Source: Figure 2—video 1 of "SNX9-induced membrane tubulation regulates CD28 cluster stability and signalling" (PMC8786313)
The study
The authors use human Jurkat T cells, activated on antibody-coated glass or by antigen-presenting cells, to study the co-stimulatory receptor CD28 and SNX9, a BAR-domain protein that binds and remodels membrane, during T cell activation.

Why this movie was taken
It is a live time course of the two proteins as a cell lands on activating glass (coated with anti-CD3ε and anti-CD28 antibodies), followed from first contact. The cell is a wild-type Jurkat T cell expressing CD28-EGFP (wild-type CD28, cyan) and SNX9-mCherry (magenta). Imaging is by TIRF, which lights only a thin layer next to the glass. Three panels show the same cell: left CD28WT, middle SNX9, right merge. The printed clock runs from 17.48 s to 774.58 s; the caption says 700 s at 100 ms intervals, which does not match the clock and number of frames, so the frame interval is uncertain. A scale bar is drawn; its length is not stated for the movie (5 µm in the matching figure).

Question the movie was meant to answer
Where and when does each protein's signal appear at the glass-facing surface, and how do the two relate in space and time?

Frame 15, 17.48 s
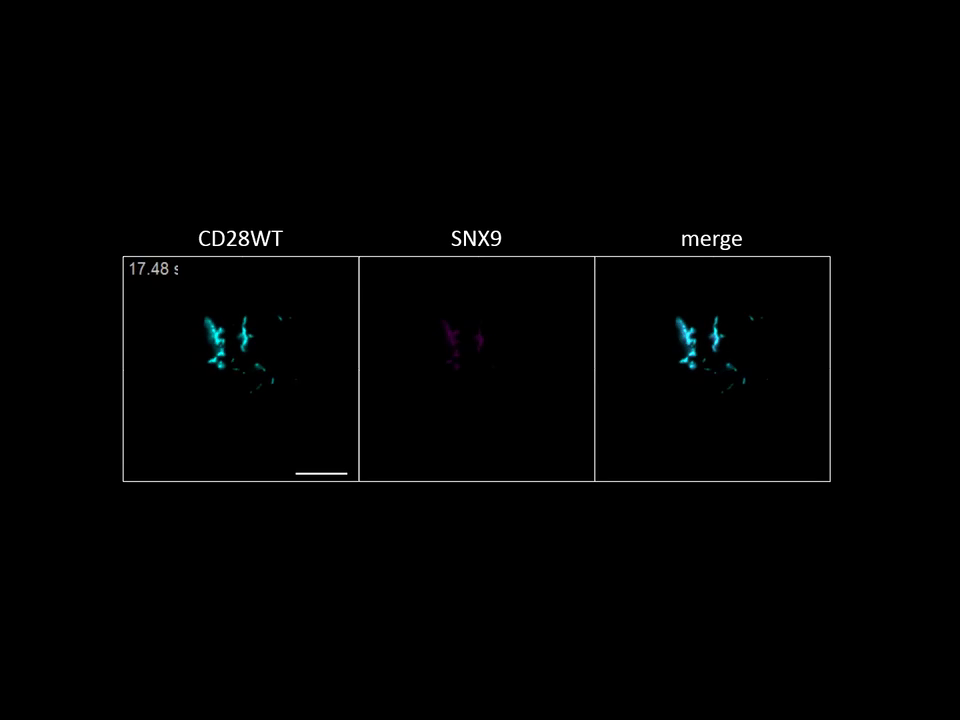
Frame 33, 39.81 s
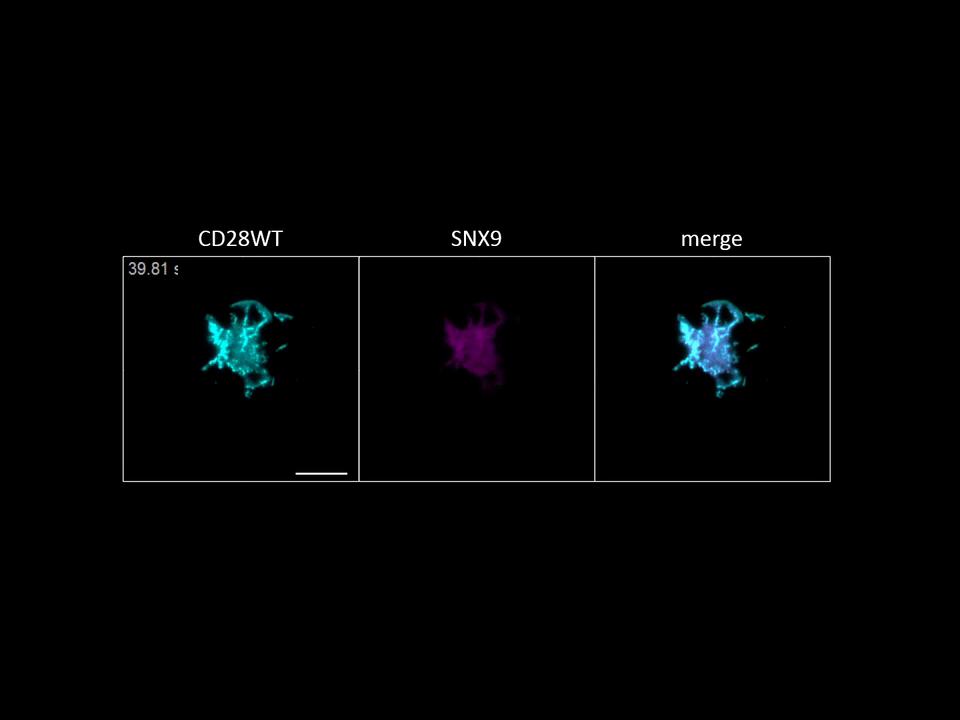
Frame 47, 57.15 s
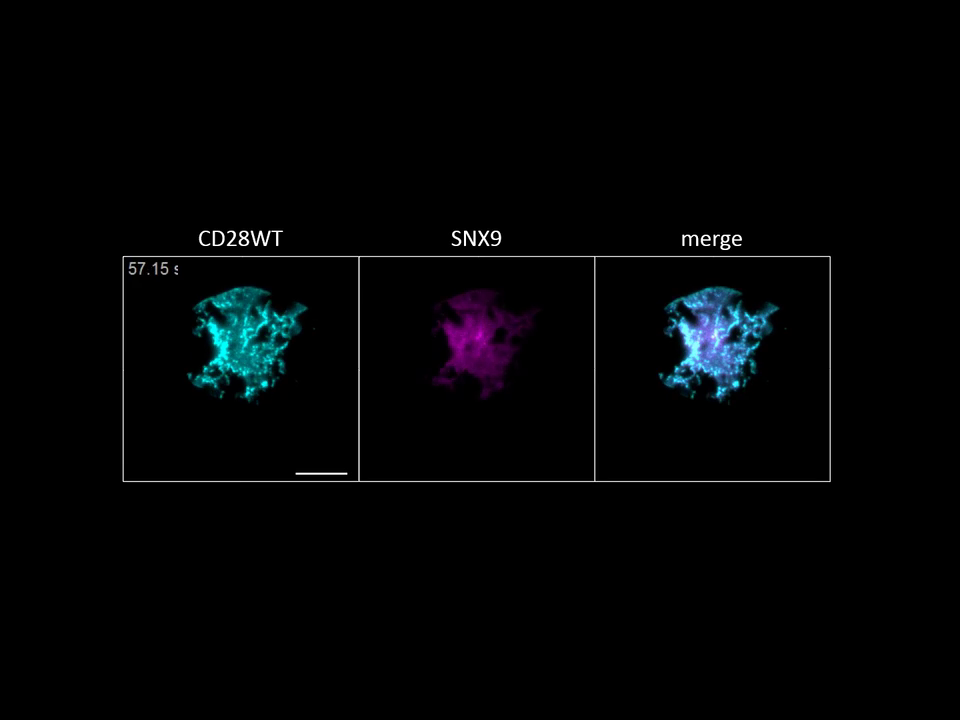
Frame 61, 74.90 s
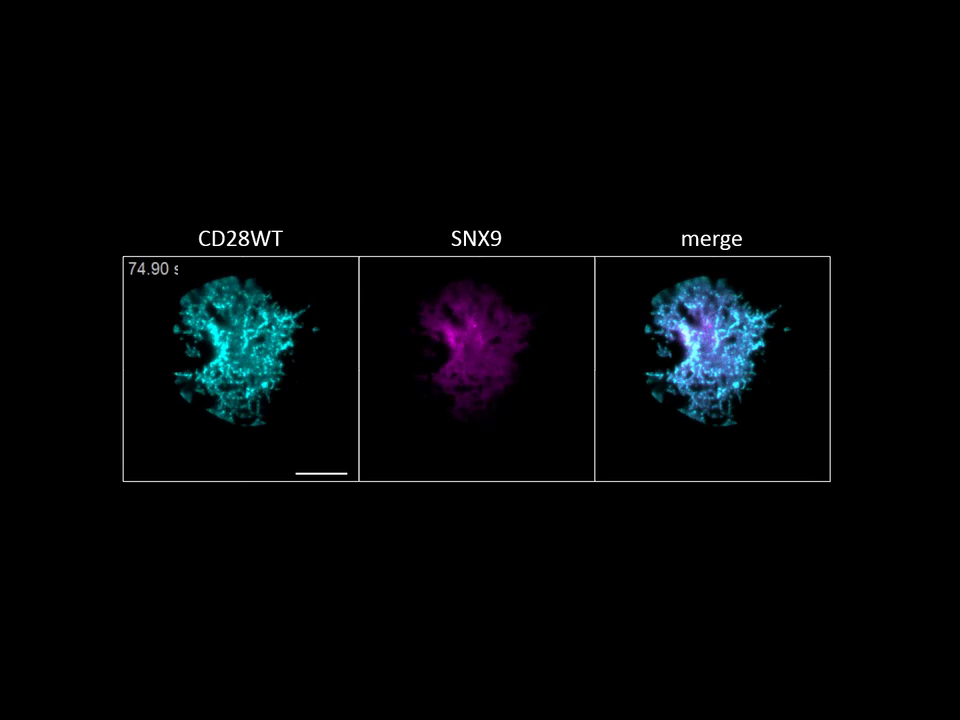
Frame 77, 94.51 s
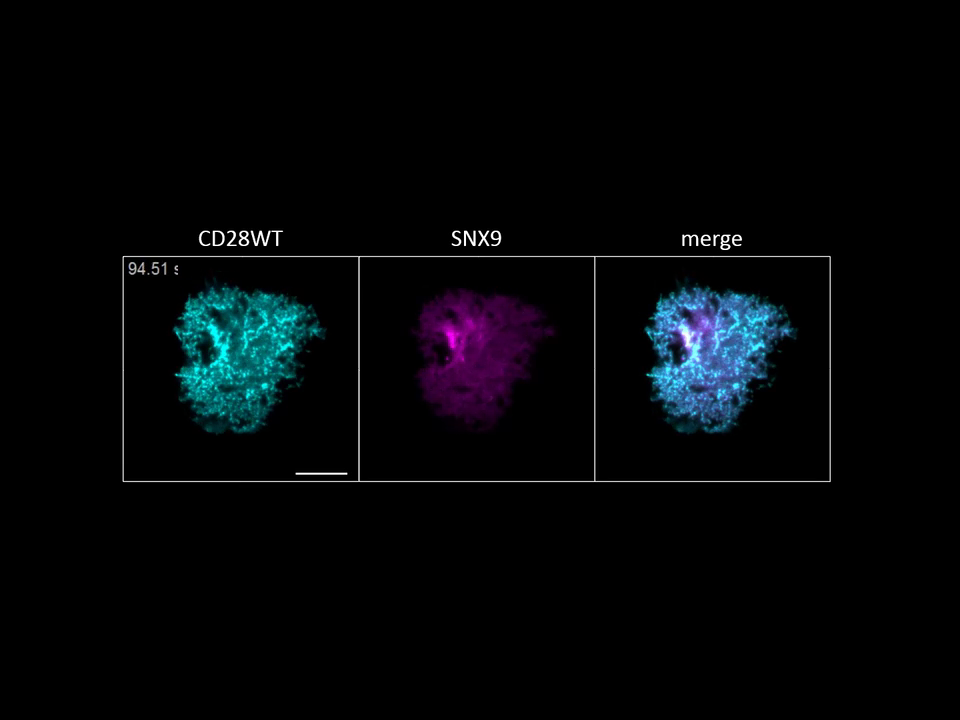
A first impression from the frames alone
The first two landing contacts reappear minutes later as the main SNX9-bearing ridge and strand. Seen: the cell first touches in two elongated CD28-marked contacts at 17 s. Structures at closely matching positions remain as the CD28-rich ridge and strand throughout spreading, and from about 465-530 s to the end they carry most of the structured SNX9. The contact therefore seems to keep a lasting imprint of how it landed. Known: SNX9 binds curved, phosphoinositide-containing membrane, and T cells make contact through microvilli and folds. Inference: first touch may trap folds pinned by immobile antibody, which SNX9 later coats. The causal link is a guess from one cell.

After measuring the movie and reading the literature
One landing ridge, not both, later gathers SNX9
In one T cell, one of the two places that first touched the glass was still a CD28-rich ridge 12 minutes later and held the brightest patch of SNX9, while the other first-touch place kept some CD28 but ended with no more SNX9 than chance.

A T cell landing on activating glass first touches at two elongated CD28-rich contacts, present from the first frame. The first reader proposed that both reappear minutes later as the main SNX9 structures. In this one cell, that holds for one of the two.

Replicate landings, a membrane dye and electron microscopy of this ridge are not available, so the proposed mechanism, folds trapped by antibody, is untested.

Compared directly, first-touch shapes do not match the late SNX9 picture, because the image slides. The slide is shared by 38 of 42 windows and is about the same when measured only outside the structures of interest. It is stage drift or rigid motion of the cell; no glass-fixed mark was found to separate them.

After registration, the left contact is the late ridge. It can be tracked from frame 15, and its outline beats all 2,000 random placements for late CD28 and SNX9, also at the same distance from the cell centre. It holds a quarter of all structured SNX9, and most of only the brightest fraction. The right contact keeps weak CD28 and has excess SNX9 at frames 323-373, but at the end its SNX9 is at chance level, 20 to 33% of placements depending on the null.

SNX9 on the left ridge is also not simply late. It is strong early, dips at frames 199-249 to a level that 3 to 7% of placements reach, and returns. Rising diffuse SNX9, imaging depth or display scaling may cause the dip.

Does being first matter? The right contact is equally early, and outside the left ridge age predicts nothing. Local CD28 density, which I first favoured, fails too: at matched CD28 the left ridge has about four times the late SNX9 of other membrane. The ridge is by far the largest CD28 structure, but with one such ridge, size, shape and history cannot be separated.

The paper tells the main story. CD28 appears first in ridges making first contact, and SNX9 then gathers in the denser clusters and stays; Figure 2E shows these same contacts, with arrows on the left ridge. Stable elongated first contacts are also reported in Jurkat cells on anti-CD3. The three other movies opened begin with spread cells.

What remains as new is modest: a quantitative check of one ridge, the failure of the second contact, the density-matched excess and the dip. Many registered landings with a membrane dye would show whether any of it is general.

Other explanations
1. Local CD28 density alone explains it: about 10%. My first report favoured this; a matched test now speaks against it. In equal CD28 bins the left ridge has far more late SNX9 than other pixels (27.8 against 7.6; 36.8 against 9.3), and other structures with equal mean CD28 (66.8, 72.8) have only 3.4 and 1.6 against 28.9.
2. Size or geometry of the ridge: about 55%. For: it is by far the largest CD28 structure (331 px; all others 80 px or less). Against or untested: among the 15 other structures total CD28 does not predict SNX9 (rho -0.27, p 0.32), and there is only one large ridge.
3. Age of contact alone: about 10%. Against: right contact and the age test outside the ridge.
4. New ridge beside the old: below 3%; tracking and outside-box registration exclude it.
5. Chance: excluded for the left ridge (0/2000), not for late SNX9 on the right.
6. Inward transport within the cell: about 5%; outside-box drift agrees. No glass-fixed fiducial was found, so stage drift and whole-cell gliding remain unseparated.
7. Changing diffuse SNX9, TIRF depth or display scaling makes the mid-movie dip: about 50%. The authors call early ridge SNX9 cytosolic.

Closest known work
Nearest, opened: PMC8786313 (the source). Same cell, same ridge, same CD28-first/SNX9-later reading. Left as new: registration, null tests, the second contact's failure, the density-matched comparison and the dip, all from one cell.
PMC5821895 (passages opened): Jurkat cells on anti-CD3 first form a stable elongated contact of about 4 um; later remote contacts, identified with microvilli, grow and fuse. Differs: TCR and CD45, no SNX9, about 5 min.
PMC6167458 (review, passages opened): microvillar contacts stabilised by cognate antigen. Differs: no SNX9, no single ridge followed for minutes.
PMC5674896 (abstract only): SNX9 assembly needs curvature and phosphoinositides; not T cells.
Sherman 2011 (LAT in first-contact ridges): cited by the source, not opened.

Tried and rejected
Unregistered overlap: fails because of drift. Both contacts pooled: hides the difference between them. Age as a general predictor: fails outside the left ridge. CD28 density as the explanation, favoured in my first report: fails in matched bins; CD28 is a display value and may clip in early frames, so the matching is approximate. Independence caveat: the 1.7,0.7 px correction came from the contacts' own tracks; the left result stands without it. Glass-fixed fiducials: none found. Other movies: no landings. The movie's bar is unlabelled, so no micrometre values are given.

